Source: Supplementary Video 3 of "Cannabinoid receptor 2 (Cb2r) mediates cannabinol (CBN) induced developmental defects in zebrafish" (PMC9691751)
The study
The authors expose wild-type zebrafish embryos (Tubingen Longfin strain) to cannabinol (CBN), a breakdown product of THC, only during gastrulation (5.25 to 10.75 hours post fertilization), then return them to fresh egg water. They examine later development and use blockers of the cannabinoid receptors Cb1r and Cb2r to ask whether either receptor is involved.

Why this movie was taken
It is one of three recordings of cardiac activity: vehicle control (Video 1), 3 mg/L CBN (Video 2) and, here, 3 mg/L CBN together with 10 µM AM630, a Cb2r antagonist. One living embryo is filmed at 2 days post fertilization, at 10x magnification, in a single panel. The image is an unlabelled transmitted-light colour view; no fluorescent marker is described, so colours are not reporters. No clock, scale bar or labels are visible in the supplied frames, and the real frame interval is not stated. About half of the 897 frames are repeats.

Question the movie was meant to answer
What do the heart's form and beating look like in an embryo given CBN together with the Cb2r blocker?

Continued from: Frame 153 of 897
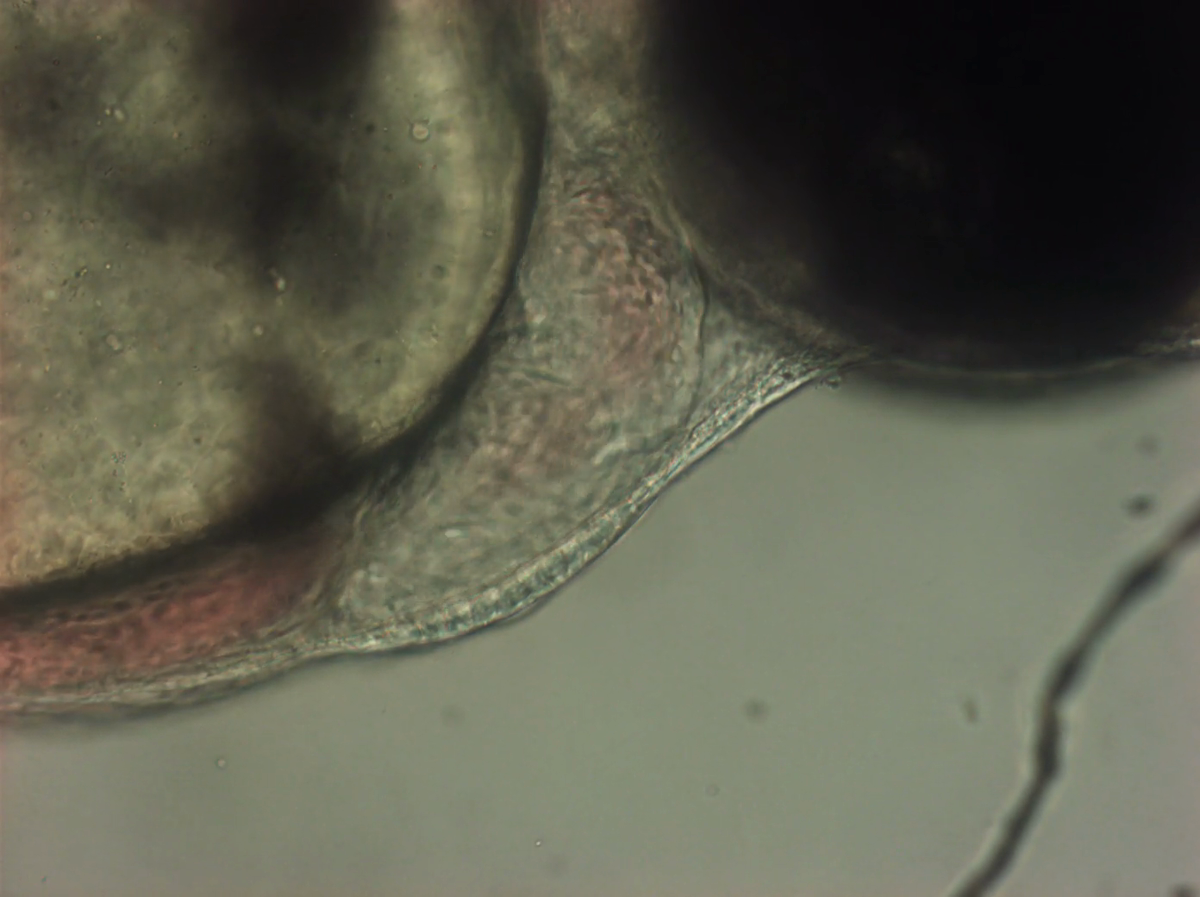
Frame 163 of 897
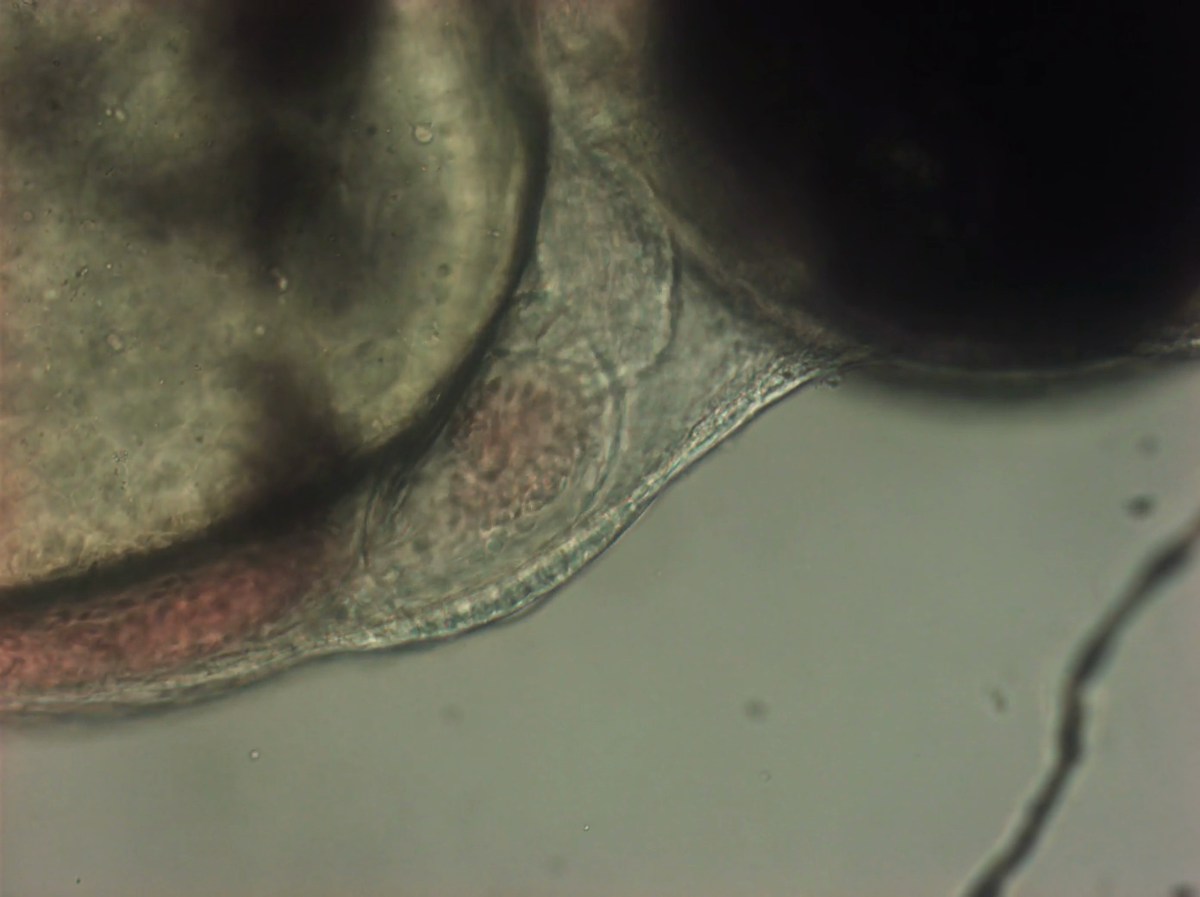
The heart finishes the atrial contraction, then goes through ventricular systole, ending with an emptied ventricle above a full atrium. The atrium is almost clear by frame 155 and already holds a streak of red cells at 156, while the ventricle is still well filled and a pale gap separates the two pools. Blood that enters so early, before much ejection, most likely comes from the vein as the atrial muscle relaxes, although a small backflow remains possible.

The ventricle then ejects: it is small with only faint cells by 160, and paler still at 163. Meanwhile the atrial blood extends toward the ventricle, and the transverse boundary at the canal reappears. This again fits the ventricle's shortening pulling the junction toward the outflow, and the canal closing down under ventricular pressure. By 163 atrial cells look distinct rather than streaked, so filling has slowed.

Red cells have not yet returned to the ventricle, so it is near end-systole. Emptying here, after 125 and 146, keeps the steady cycle with no dropped beat.

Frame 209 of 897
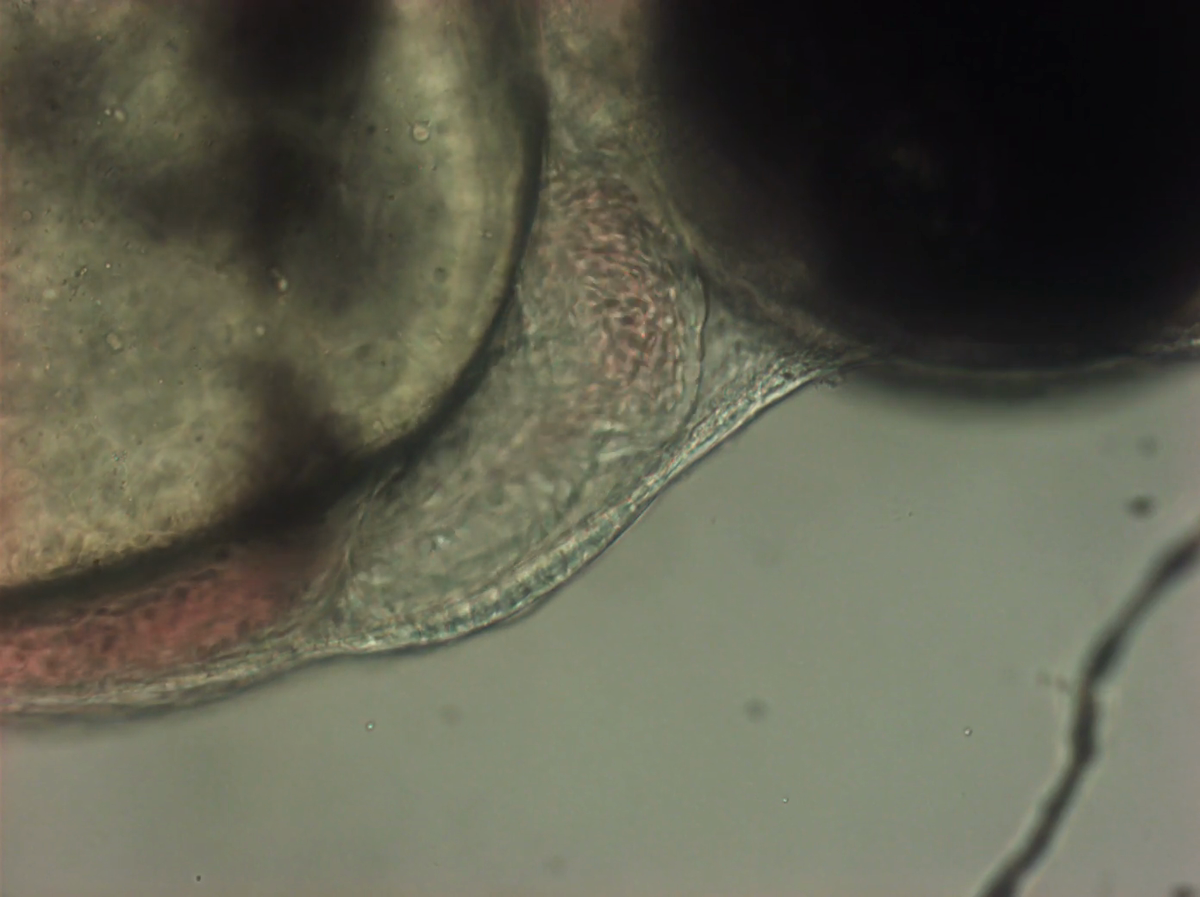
The heart completes two more beats and part of the next contraction, ending with the atrium almost emptied into a ventricle packed with red cells. The matching states at frames 163 and 201 (emptied ventricle, full atrium) and at 156 and 194 (full ventricle, atrium just refilling) lie 38 frames apart, slightly over two cycles, since these beats last about 18 frames each. Every atrial emptying is followed by a ventricular ejection, so pacing and conduction remain steady.

At 194 the first atrial blood again forms a streak toward the inflow, with a pale gap at the canal before the ventricle has ejected much. That repeat strengthens venous filling as its main source.

At 171 blood spans the open canal. By the current frame only faint cells remain on the atrial side, and the ventricular base has moved toward the inflow, so the relaxed ventricle lengthens as the atrium shortens. Ventricular cells crowd along the outer curvature, both now and during ejection at 178. Inflow may be steered along that wall, though overlap in depth could produce the same pattern.

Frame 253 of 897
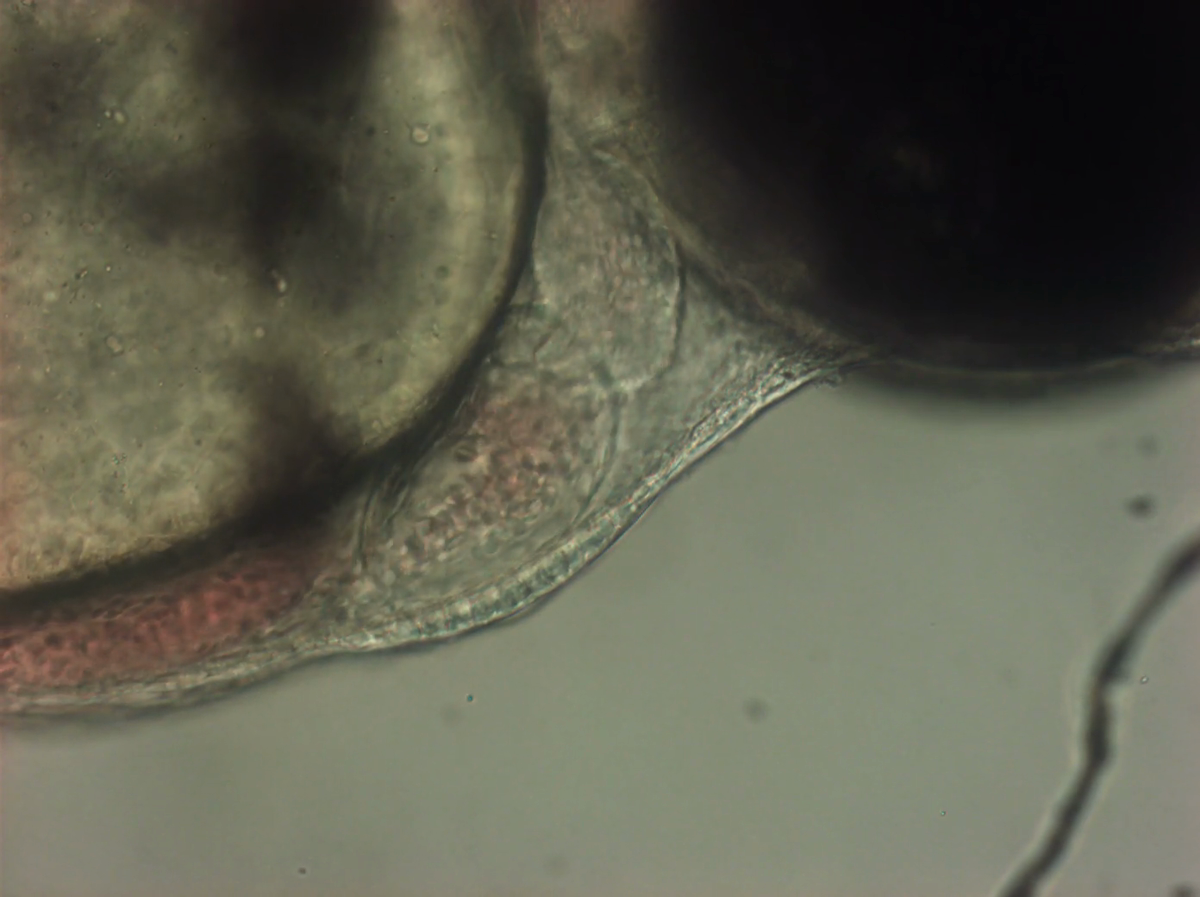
The heart completes two more beats and enters a third ventricular ejection, keeping its atrium-then-ventricle order. The ventricle is small and pale with a packed atrium at 216 and 238, and blood spans the open canal at 246, closely matching the state at 209 about two cycles earlier. Spacing thus still fits a cycle of roughly 19 frames, with no visible dropped beat.

At 224 the ventricle has already widened and holds many red cells, while a pale gap separates them from a still well-filled atrium. Filling before the main atrial squeeze is therefore probably substantial, although its source remains unresolved and atrial contraction may just be starting.

In the current frame, faint cells remain in the narrowed ventricle above a full atrium. This phase, some six frames after the expected filling peak, favours blood still leaving over blood returning. Both chambers keep contracting strongly, without evident pericardial swelling, but one embryo cannot show that blocking Cb2r is responsible.

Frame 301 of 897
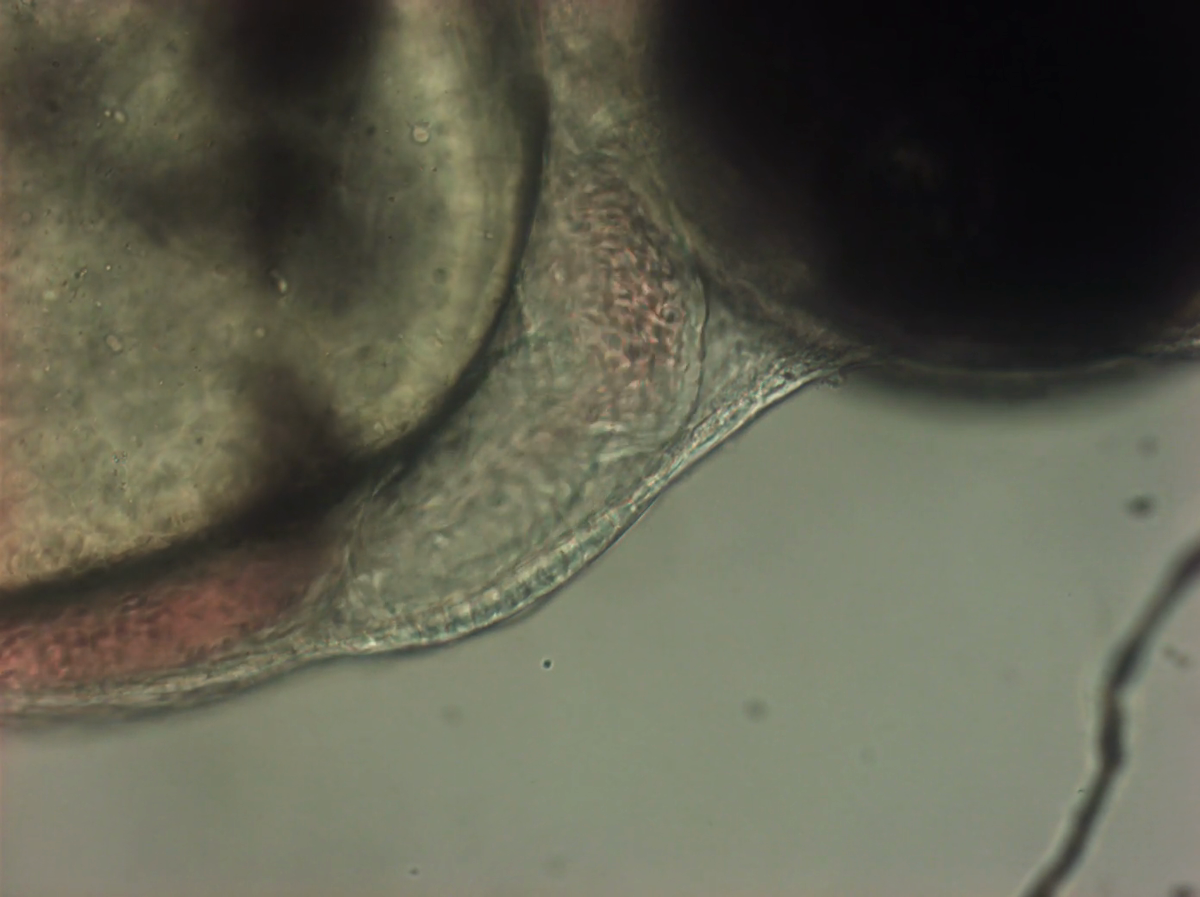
The heart completes two more beats and is again finishing atrial contraction, keeping its atrium-then-ventricle order. The current state closely matches frame 209, five beats earlier, so the cycle now averages about 18.4 frames, slightly shorter than the nearly 19 of the first eight beats. A small quickening of the pacemaker would explain this, but uneven frame capture could too.

At 261 the atrium is still full, its blurred cells probably starting to move. Red cells already occupy the ventricle's outflow side, with a paler zone beside the canal, and the junction has not yet moved back toward the inflow. This modestly strengthens outflow return as a source of early refilling, without excluding flow through the canal.

By 285 the ventricle is packed while only a short streak has entered the atrium; at 293 those states have reversed. In the current frame a thin trail of cells leads from the pale atrium through the canal into the long, distended ventricle, so atrial emptying remains nearly complete.

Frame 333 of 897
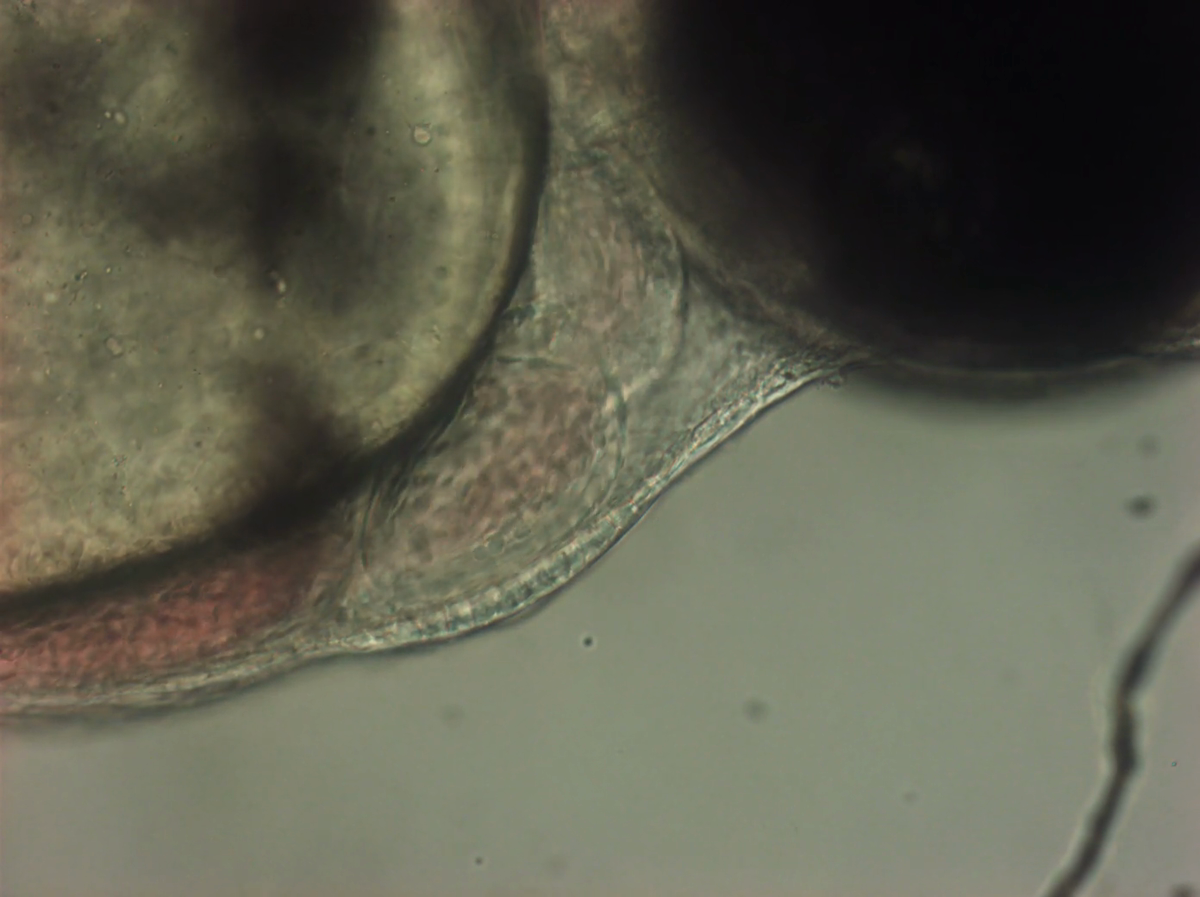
The heart finishes one beat, runs through a second ventricular ejection and is now in early ventricular filling, with a full atrium yet to empty. The ventricle is packed at 301 and 322 and nearly clear at 312 and 328. Allowing for the gaps between frames, this fits the roughly 18-frame cycle, with each atrial beat still conducted.

At 322 only a faint streak lies in the atrium, toward the inflow, while the ventricle is full; by 328 those states have reversed. Venous return therefore again overlaps ejection, and the packed cells then spread along the atrium by 333.

Red cells are streaked in the ventricle at 317 and again now, so blood is probably moving there before the atrium has emptied. The canal boundary is distinct mainly on its yolk side, leaving a possible path along the outer side. This weakens the recent preference for outflow return: early forward filling remains equally plausible.

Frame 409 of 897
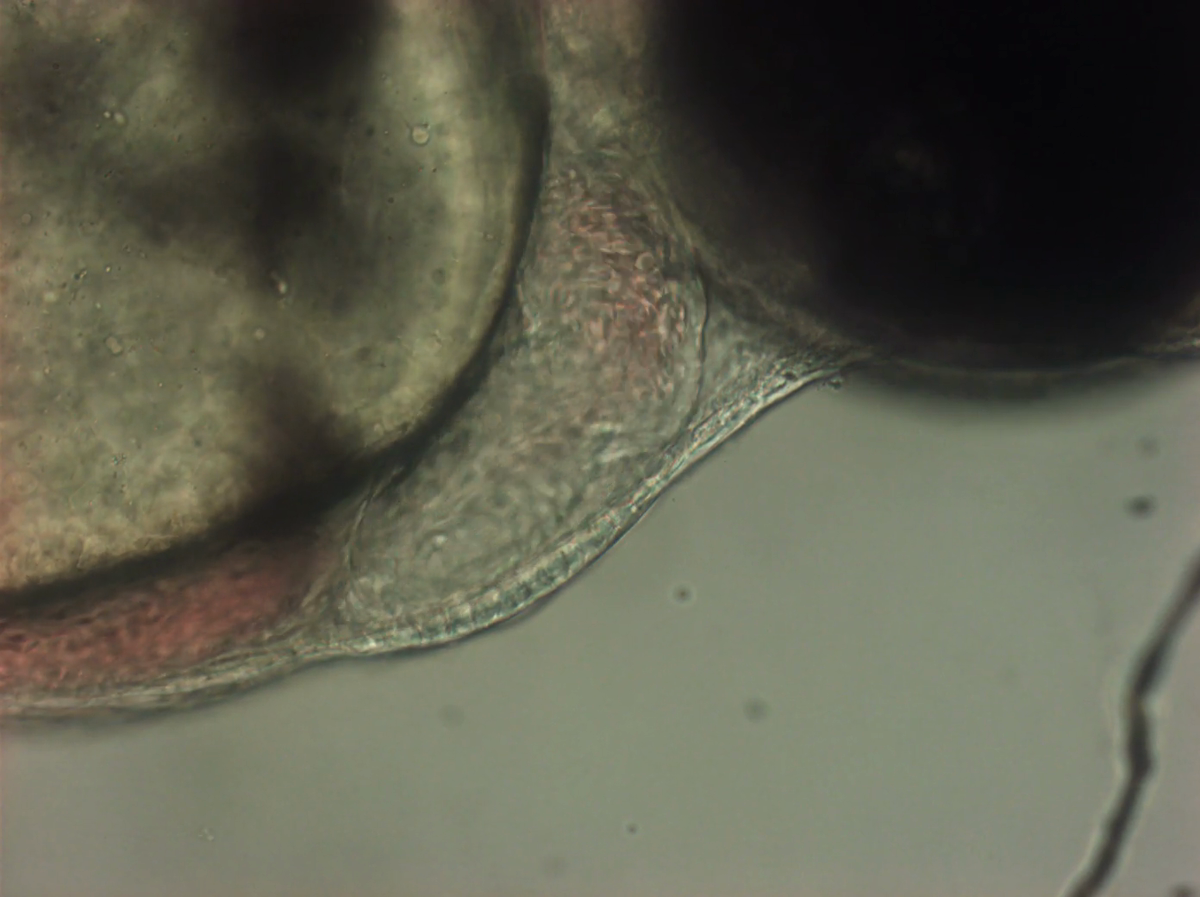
The heart keeps handing blood from atrium to ventricle, and this interval spans about four full beats, ending late in another atrial squeeze. The ventricle is small and pale above a packed atrium at 346 and 384. At 358 it is full of red cells while only faint ones lie in the atrium. The current frame matches 301, with six beats in between, so the cycle stays at about 18 frames. Each atrial emptying is followed by a full ventricle and then its ejection, with no skipped response.

Partly filled ventricles lie above blood-filled atria at two opposite phases. Frame 371 falls in late filling, as the atrial contraction begins and the atrium has started to lose blood. Frame 396 falls in ejection, when venous return is already refilling the atrium.

In the current frame the ventricle's base has again moved toward the inflow, and scattered cells trail through the open canal from a mostly cleared atrium. Strong emptying of both chambers and the absence of visible pericardial swelling persist.

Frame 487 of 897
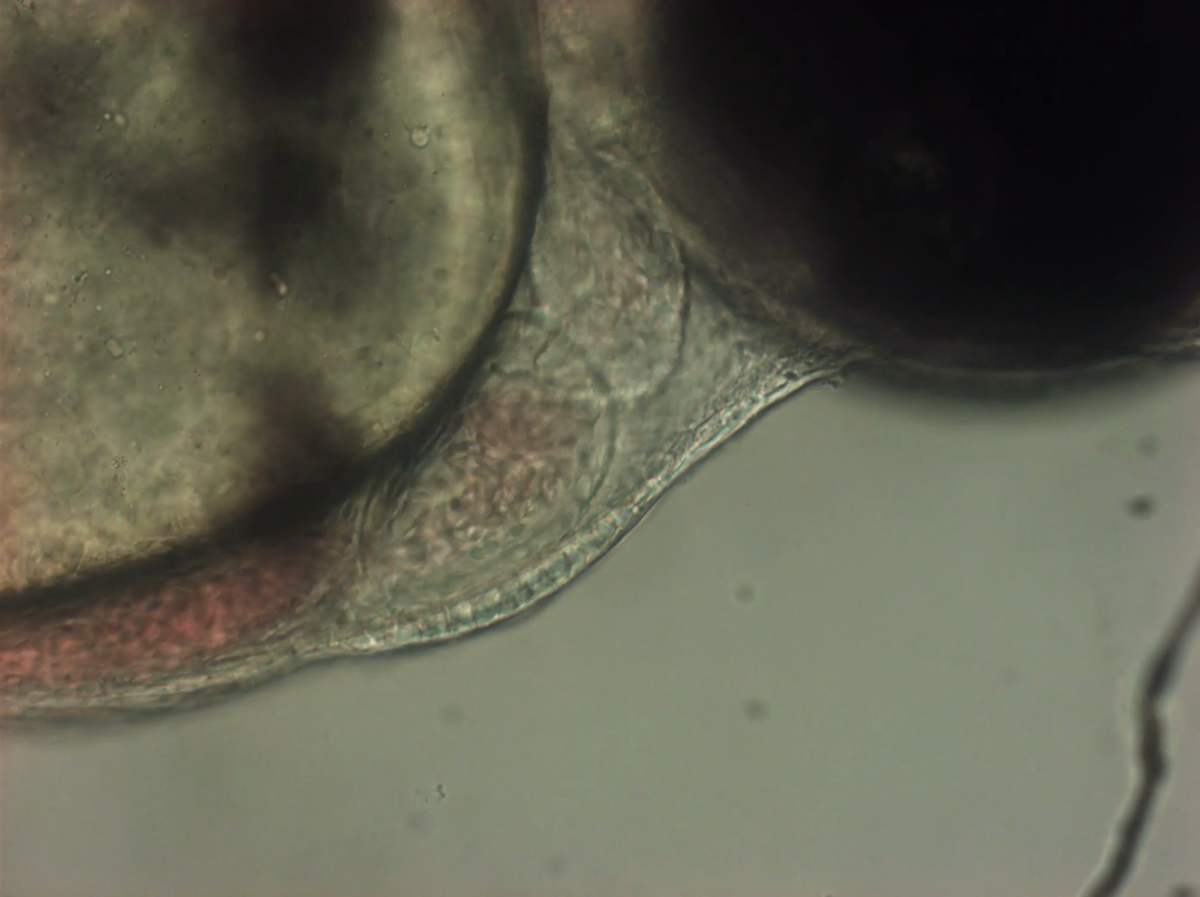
The heart runs through about four more beats, and its phases still advance as a steady rhythm predicts. With a cycle near 18 frames, frames 39 apart should fall slightly over two beats apart, and they do. The ventricle is packed at 409, partly emptied at 448 and paler still now, with the atrium already refilled in the last two. Likewise, it goes from faintly to more fully refilled between 422 and 461, and from small and pale to nearly clear between 435 and 474. Each expected ejection is caught underway or completed, so a dropped ventricular response is unlikely here.

At 461 streaked red cells in the ventricle extend toward the canal while the atrium remains full. This keeps early forward filling plausible, but does not settle the source.

In the current frame, probably late ejection, infolded walls narrow the canal from both sides between the two blood pools. These may include the endocardial cushions, which would limit backflow. No pericardial swelling has appeared.

